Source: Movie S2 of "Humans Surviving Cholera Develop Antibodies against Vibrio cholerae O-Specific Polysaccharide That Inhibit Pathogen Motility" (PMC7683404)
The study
The authors take antibodies from people recovering from cholera in Bangladesh, mix them with V. cholerae, and use video microscopy to test whether they affect bacterial swimming. V. cholerae has a single polar flagellum, sheathed in lipopolysaccharide that displays O-specific polysaccharide (OSP).

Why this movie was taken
It is one of three matched movies; the others use buffer (PBS) alone or a human antibody against OSP. Here V. cholerae O1 strain O395 (OD600 0.1) was incubated for 5 min with AT11, a human monoclonal IgG against flagellin A, at 0.25 µM. There is no fluorescent label: bacteria appear bright on black. The methods describe dark-field imaging with a 40× objective (a related figure legend says phase contrast). Each exposure lasts 400 ms, so a cell that moves during it leaves a line and a cell that stays put appears as a dot. The methods give 100 frames per recording, played at 30 frames per second; the file is looped, so the same sequence repeats. Single panel, no scale bar or clock.

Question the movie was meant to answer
How do individual bacteria behave after incubation with an antibody against flagellin A?

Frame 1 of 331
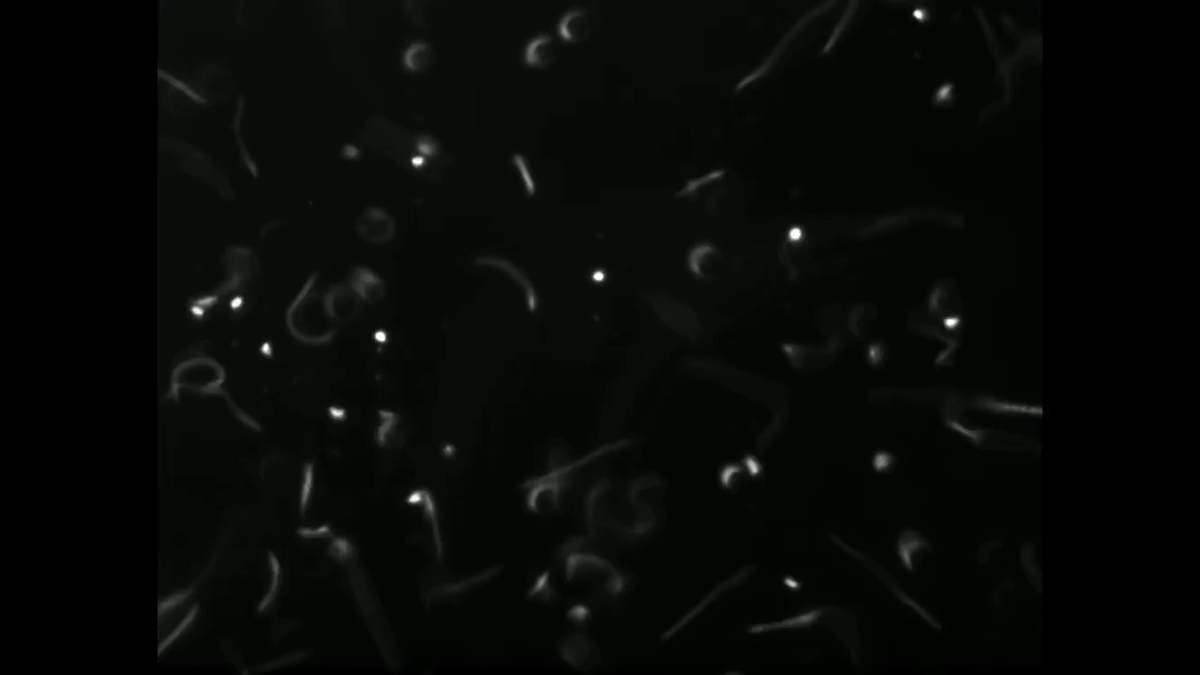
Each bacterium here is a curved rod driven by one polar flagellum, which a sodium-powered rotary motor turns like a propeller. Its filament is built from several flagellins, with FlaA the one required for motility in other studies [PMC12607845], and is wrapped in a membrane sheath whose outer surface carries LPS with OSP. The experiment asks whether AT11, an IgG against FlaA, can impair that propeller. An intact sheath should hide the flagellin core, so AT11 may reach few targets, whereas anti-OSP IgG could bind the sheath and cell body directly and crosslink them.

After 5 min with AT11, much of the population is still swimming: many cells drew long tracks within the single 400 ms exposure, some straight, others arced, with one closing into a loop. Arcs fit the circling that flagellated bacteria show near glass. Sharp bends, such as the broad faint track in the close-up, probably mark reorientations: tracking of an O395 derivative in other work shows forward runs, reversals, brief backward runs and then a flick of roughly 90° [PMC8478464], so one exposure can hold a whole turn. Broad, faint tracks belong to cells swimming above or below focus.

Other cells left compact bright dots, so they barely moved during this exposure; they may be stuck, paused or non-motile. Crescents and rings are ambiguous, either defocused cells or tight circling. No large clumps are evident. One frame cannot show whether AT11 caused any of the stillness.

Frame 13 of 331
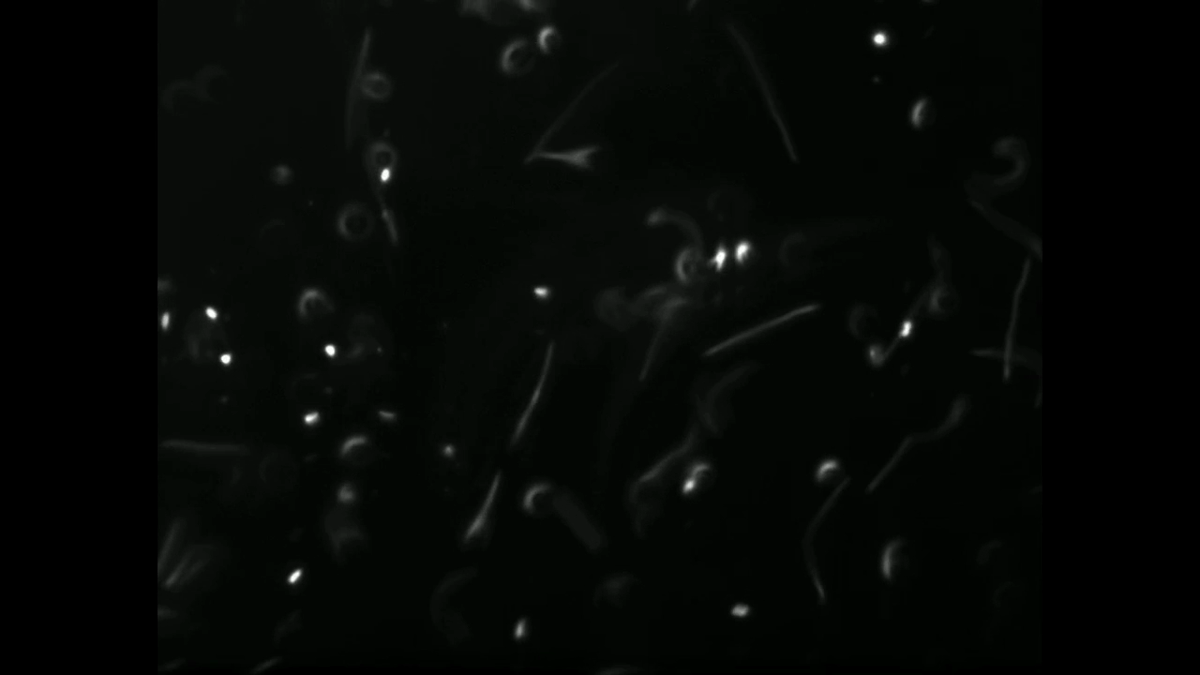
Swimming continues undiminished across this interval, so most flagellar motors are still turning and their filaments still push cells forward despite AT11. Successive exposures keep filling with new long tracks as swimmers cross the focal plane. One now traces a sharp V near the top, consistent with a reorientation, which needs a working motor and filament. No progressive slowing or clumping is visible; this fits, but does not prove, FlaA being shielded by the sheath.

The cells that do not swim behave differently. Most bright dots creep together in roughly the same direction, so they are probably suspended, non-swimming cells carried by fluid flow, while a few stay fixed, probably attached to glass. Many crescents and rings persist and drift too, so most are probably defocused non-swimmers rather than circling cells. Near one drifting cell, a short track gave way to a second bright dot, perhaps a swimmer pausing; lasting attachment cannot be judged yet.

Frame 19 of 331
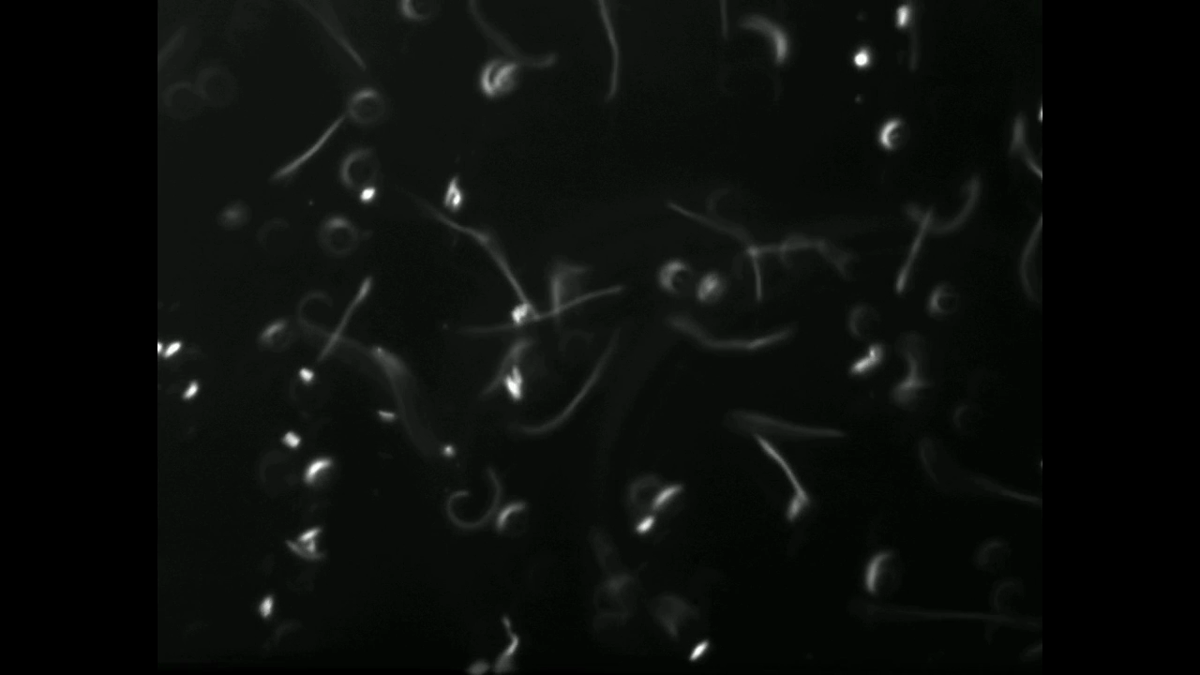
Swimming remains vigorous, with new straight, bent and tightly hooked tracks in each exposure, so AT11 still produces no visible progressive loss of propulsion. The swimmer that seemed to pause beside a drifting cell did not stay: its bright dot was gone by the next exposure, replaced by a track, so it probably swam off rather than attaching. A few compact, kinked traces in the current frame suggest swimmers turning repeatedly or jiggling in place, which would still require active motors, though overlapping cells could look similar.

Non-swimmers keep drifting together at slightly different rates, as expected if flow speed varies with depth, while a few dots stay fixed. One sharp drifting dot blurs as its cell leaves the focal plane, and it closes on the crescent beside it. Farther down, another dot and crescent that almost touched draw apart. Such changes in both directions fit cells carried at different depths better than antibody-linked pairs, which should keep their spacing. Lasting crosslinking by this IgG remains unseen.

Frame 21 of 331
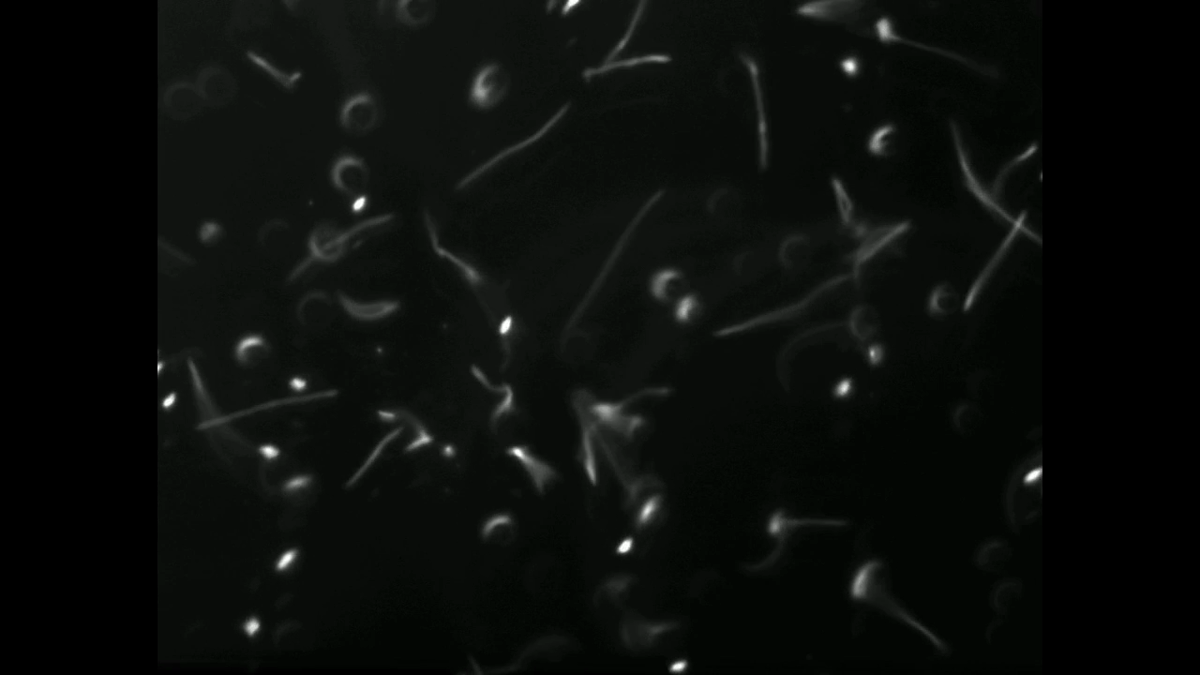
Swimming continues at about the same level: each exposure holds a fresh set of straight and bent tracks, so most flagella still give thrust with AT11 present. Several tracks converge near one spot midway through the interval, and a zigzag trace lies nearby now. These may be swimmers reorienting repeatedly, but crossing paths of different cells would look the same.

At least two compact, irregular traces from the last note resolve into sharp dots moving with the drift, so some were probably carried cells that wobbled or were overlapped by a swimmer, which weakens the idea of active jiggling in place.

The non-swimmers again argue against lasting crosslinks. One doublet separates as one cell drifts away while its partner stays fixed, probably on the glass. Elsewhere, a dot drifts past a slower crescent without catching. Both fit chance alignment of cells at different depths, though a brief, weak contact remains possible.

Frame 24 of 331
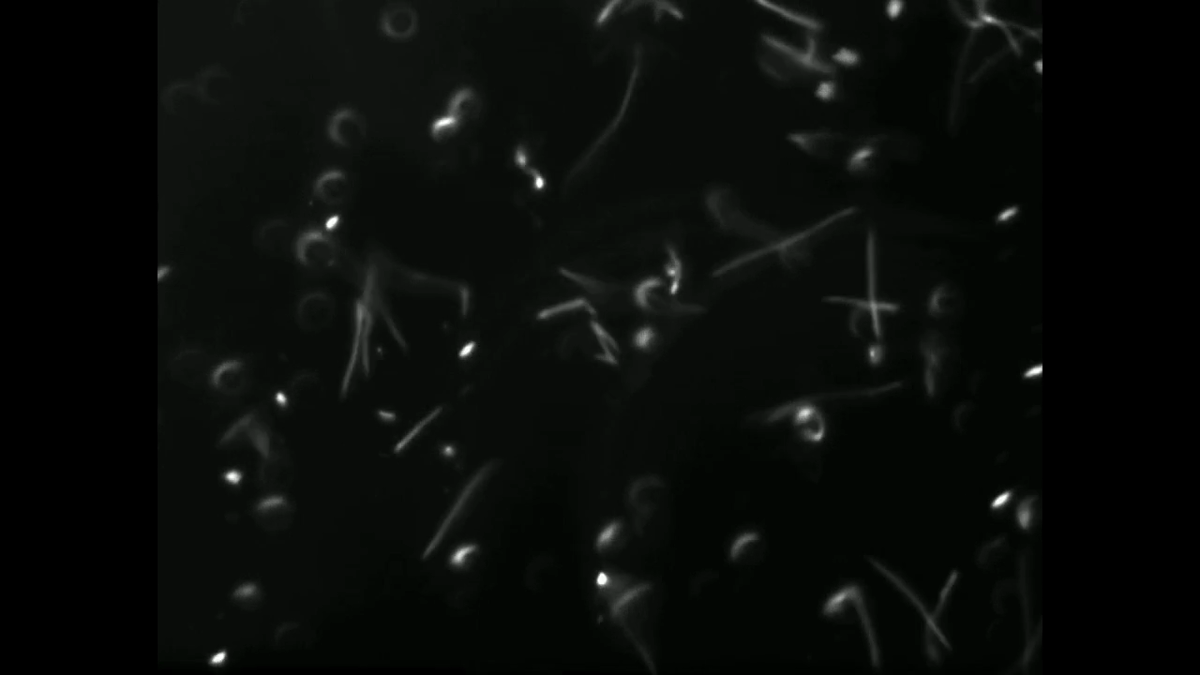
Propulsion continues unchanged, with new straight, bent and zigzag tracks in each exposure, so most motors and filaments still work with AT11 present. One swimmer appears to pause reversibly: a short bright streak stays nearly in place for two exposures midway through the field, then is gone by the current frame. If this was one cell, its motor probably slowed or reversed direction and then resumed, which argues against a lasting block. A fan of tracks from one point may be one cell reversing repeatedly, or several crossing.

The non-swimmers keep drifting while a few stay fixed. A bright dot that overlapped a ring separates from it, and the dot and crescent seen nearly touching are now well apart, again suggesting different depths rather than crosslinking. Swimmers cross drifting cells without visibly collecting there. A new pair of linked dots could be one cell stopping twice or two neighbours; this frame cannot show whether they are attached.

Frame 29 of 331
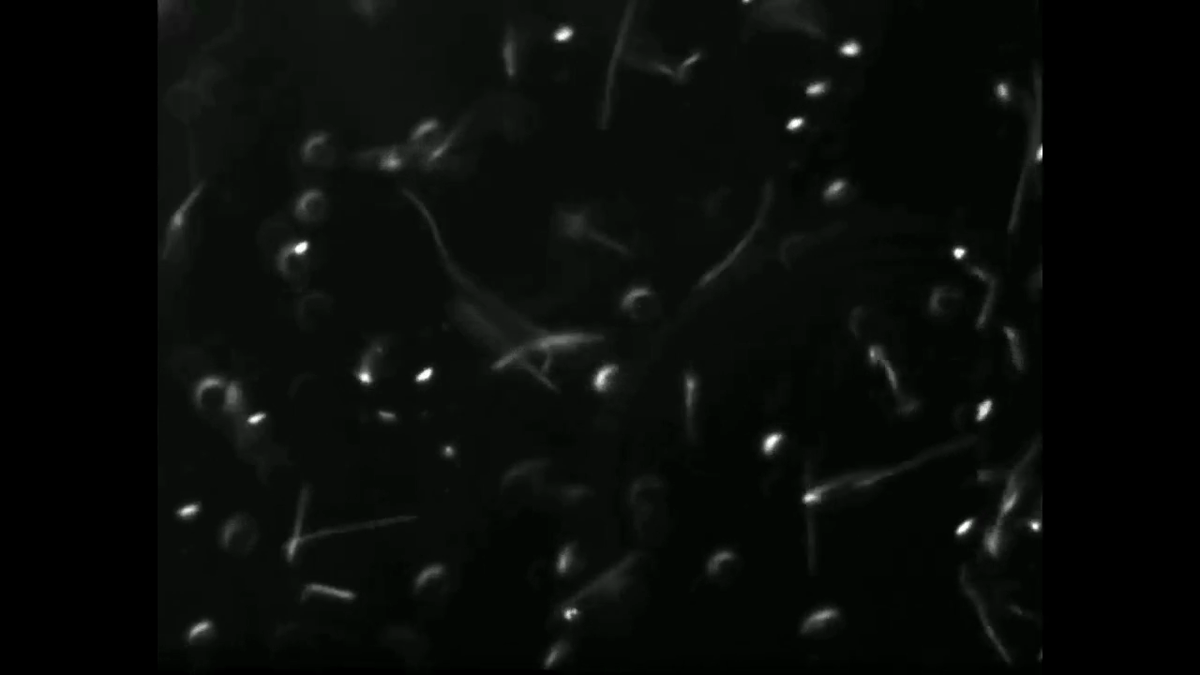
Swimming persists at a similar level, and cells keep changing direction, so AT11 still shows no progressive block of propulsion. In the lower right of the field, one swimmer probably curved in, lingered as a compact trace, then nearly stopped as a bright, short streak for an exposure. The current exposure shows two long arms meeting at a bright point there, as expected if it paused, then reoriented and left. A second cell could have added an arm. Another sharp V toward the lower left also has a bright vertex, suggesting slowing at the turn, perhaps during a motor reversal.

The linked pair of dots from the last note vanished within one exposure, so it was probably a swimmer stopping briefly rather than two lastingly crosslinked cells. Two blurred drifting cells sharpen into compact rods, supporting the view that many crescents are defocused non-swimmers. The separating dot and ring are now farther apart, and no growing aggregates appear.

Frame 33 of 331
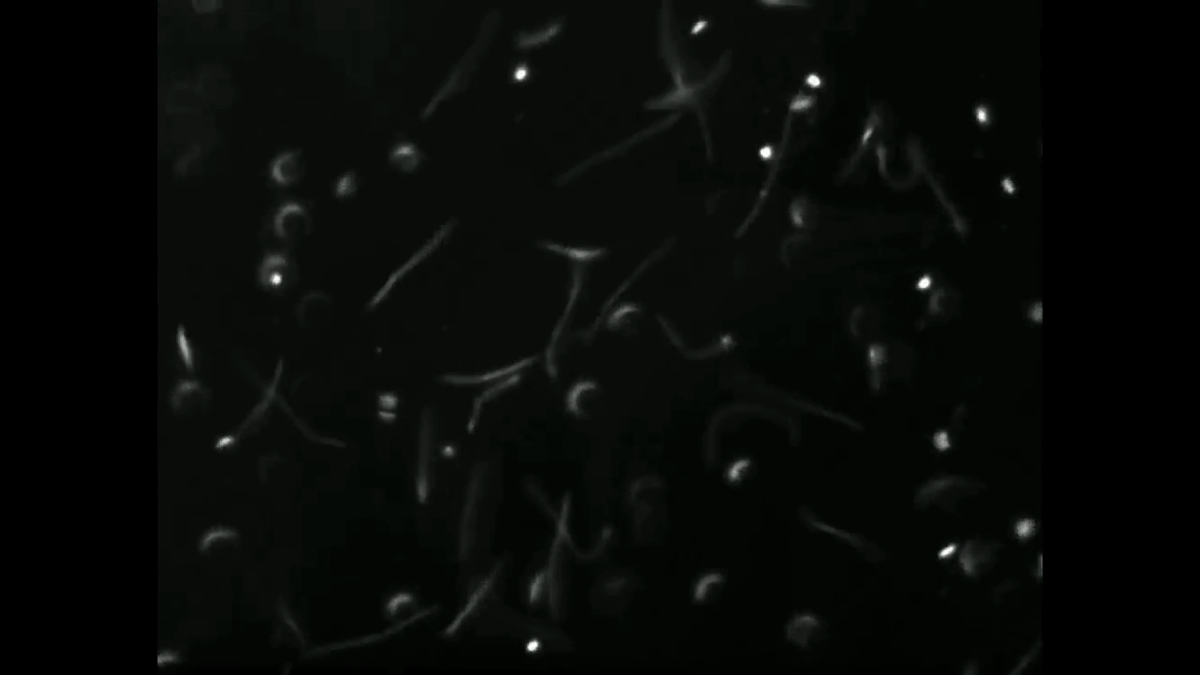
AT11-treated cells keep swimming and turning at about the same level, with fresh straight, V-shaped and zigzag tracks in each exposure, so most flagella still deliver thrust. The swimmer that appeared to stop at the vertex of two long arms left no dot there in the next exposure, which supports a brief pause at a reorientation rather than lasting arrest. A star of tracks near the top and a T-shaped trace now may be repeated reorientations or crossing cells.

The non-swimmers offer another test of crosslinking. A swimmer's track met a stationary cell at right, but only the stationary cell remained afterward, so the swimmer probably passed without sticking. Among the drifting cells in the upper right, one gains on a slower neighbour, again suggesting flow that differs with depth. Left of centre, a drifting cell now lies almost beside a stationary one; whether it passes or stays will help separate chance alignment from attachment. No growing clumps appear.

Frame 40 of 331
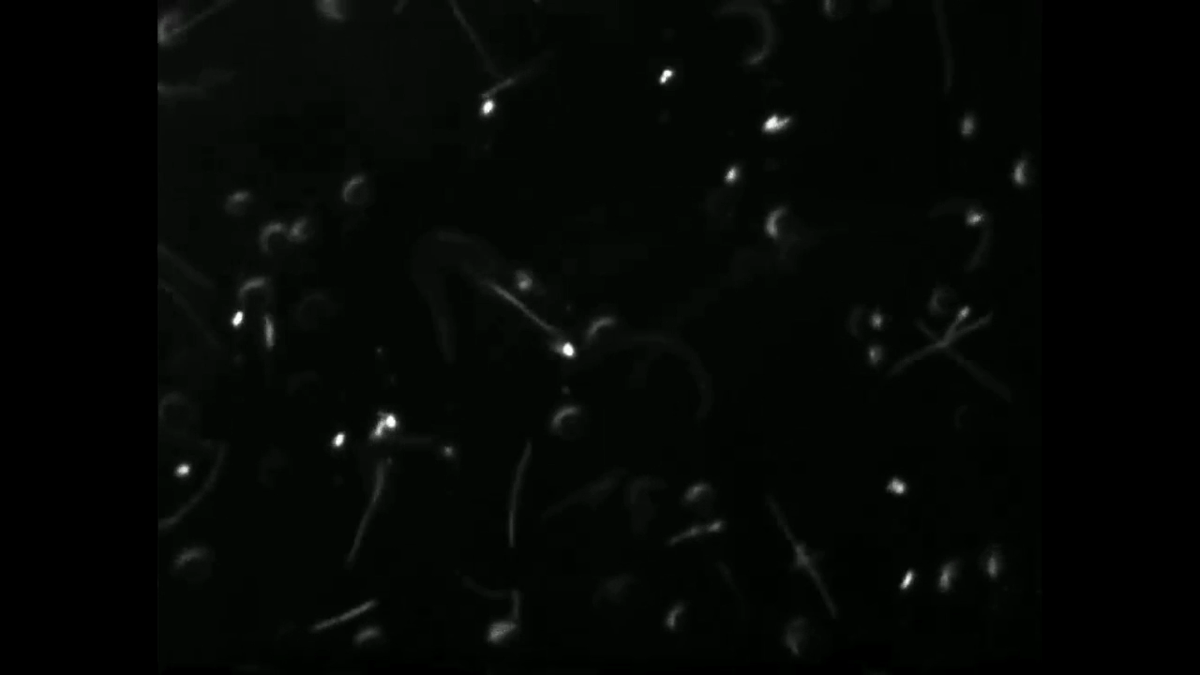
Most AT11-treated cells that swim still do so, with straight, curved and branched tracks replaced from one exposure to the next and no sustained loss of propulsion. In the current exposure, a straight track ends in a bright point near the centre, probably a cell that slowed as it began to reorient; a faint, out-of-focus arc beyond the neighbouring crescent need not belong to it. Left of centre, irregular traces gave way to a bright spot that has stayed nearly put for two exposures beside a short streak and a fixed cell. This may be a longer pause or a swimmer meeting that cell.

A slower kind of swimmer shows itself at far left. A curved rod moves less than its own length or so per exposure, climbing, turning over a drifting ring and dot, then heading down again with its long axis along its path, so its flagellum is probably driving it weakly.

The non-swimmers mostly argue against strong crosslinking. The drifting cell left of centre kept moving away from its fixed neighbour. One case is open: in the upper right, the cell gaining on its neighbour now overlaps it, and they have drifted as one bright shape for several exposures. Slow passing at different depths or real contact could explain this.

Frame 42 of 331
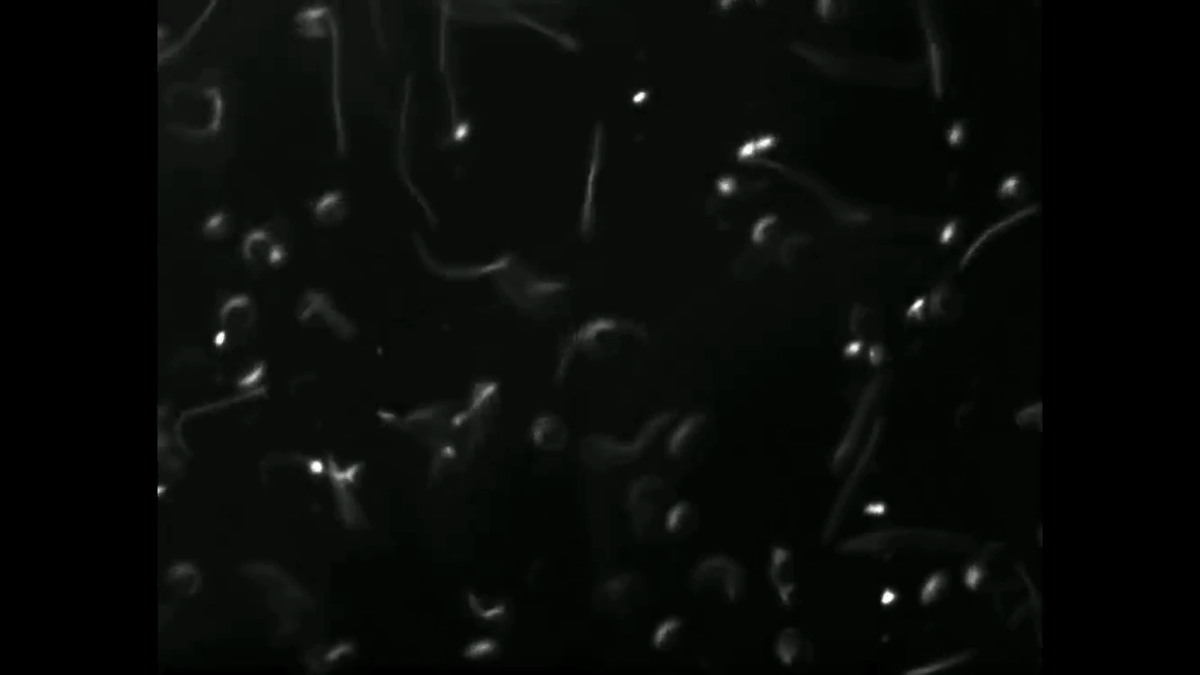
Propulsion stays intact, and two cases that looked like longer stops turn out to be short-lived. Near the centre, the bright point held its place for a second exposure, with its straight approach track replaced by a new one leading down and left, and was gone in the current frame. One swimmer probably arrived, paused, reoriented and left. Left of centre, the compact bright spot likewise gave way to a hooked track, then to a branched trace near a drifting cell, so at least one cell there was still moving actively, and the fixed cell it had touched is alone again. Such resumptions are hard to reconcile with AT11 permanently jamming the motor or filament.

The overlapping cells in the upper right now resolve into two bright lobes, which favours slow passing, though they still touch and contact remains possible. At right, a drifting cell slides alongside a fixed one without an evident catch. Lasting crosslinking remains undemonstrated.

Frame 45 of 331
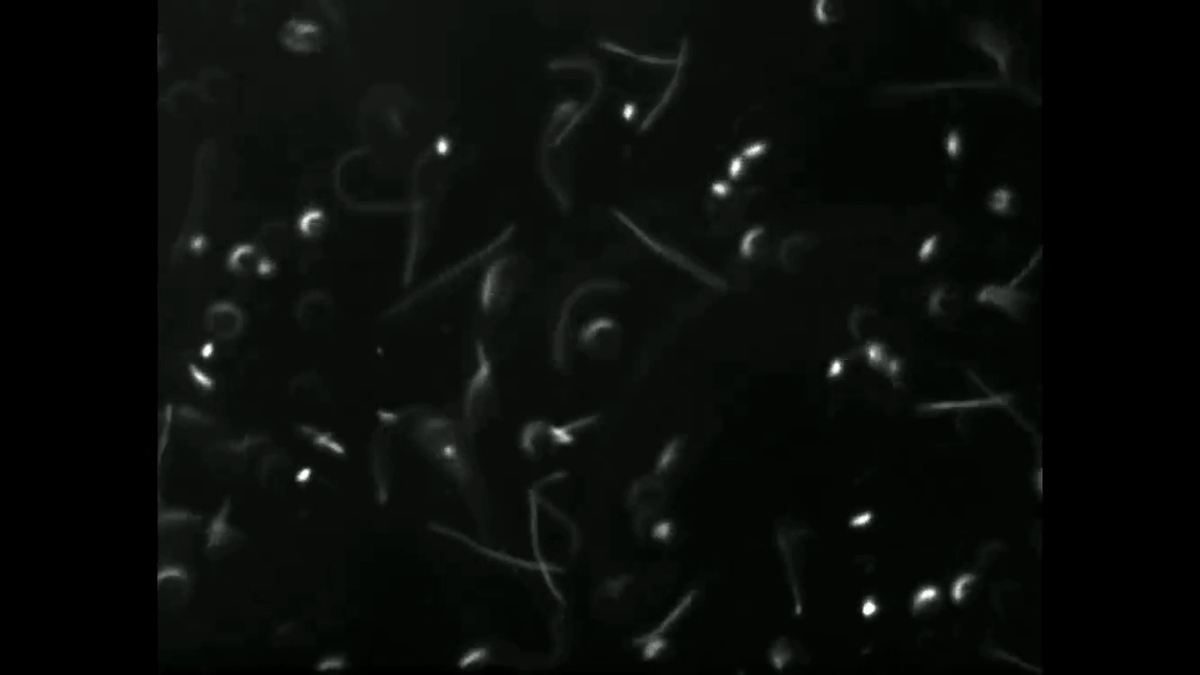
AT11-treated cells still swim and reorient, with new straight, hooked and V-shaped tracks in each exposure and no sign that flagellar thrust is failing. The swimmer that made the branched trace beside a drifting cell left of centre was gone by the next exposure, leaving that cell alone, so their meeting produced no lasting bond.

In the upper right, the two touching lobes are drawing apart and the leading cell is closing on the next drifting dot, which further supports passing at different depths over crosslinking. At right, a drifting cell has moved clear of the fixed cell it lay beside. A bright, irregular shape now covers that fixed cell, perhaps another arrival or a lingering swimmer, so contact there is undecided.

At far left, the slow curved rod swings through roughly a quarter turn as it rounds the bottom of its path. Its long axis follows the curve it travels, as expected of a cell driven by its flagellum; passive tumbling in flow would not tie heading to motion in this way. Its path has so far stayed in one place while its neighbours drift past, so it probably swims close to the glass, where flow is slow. One such cell cannot be credited to AT11.

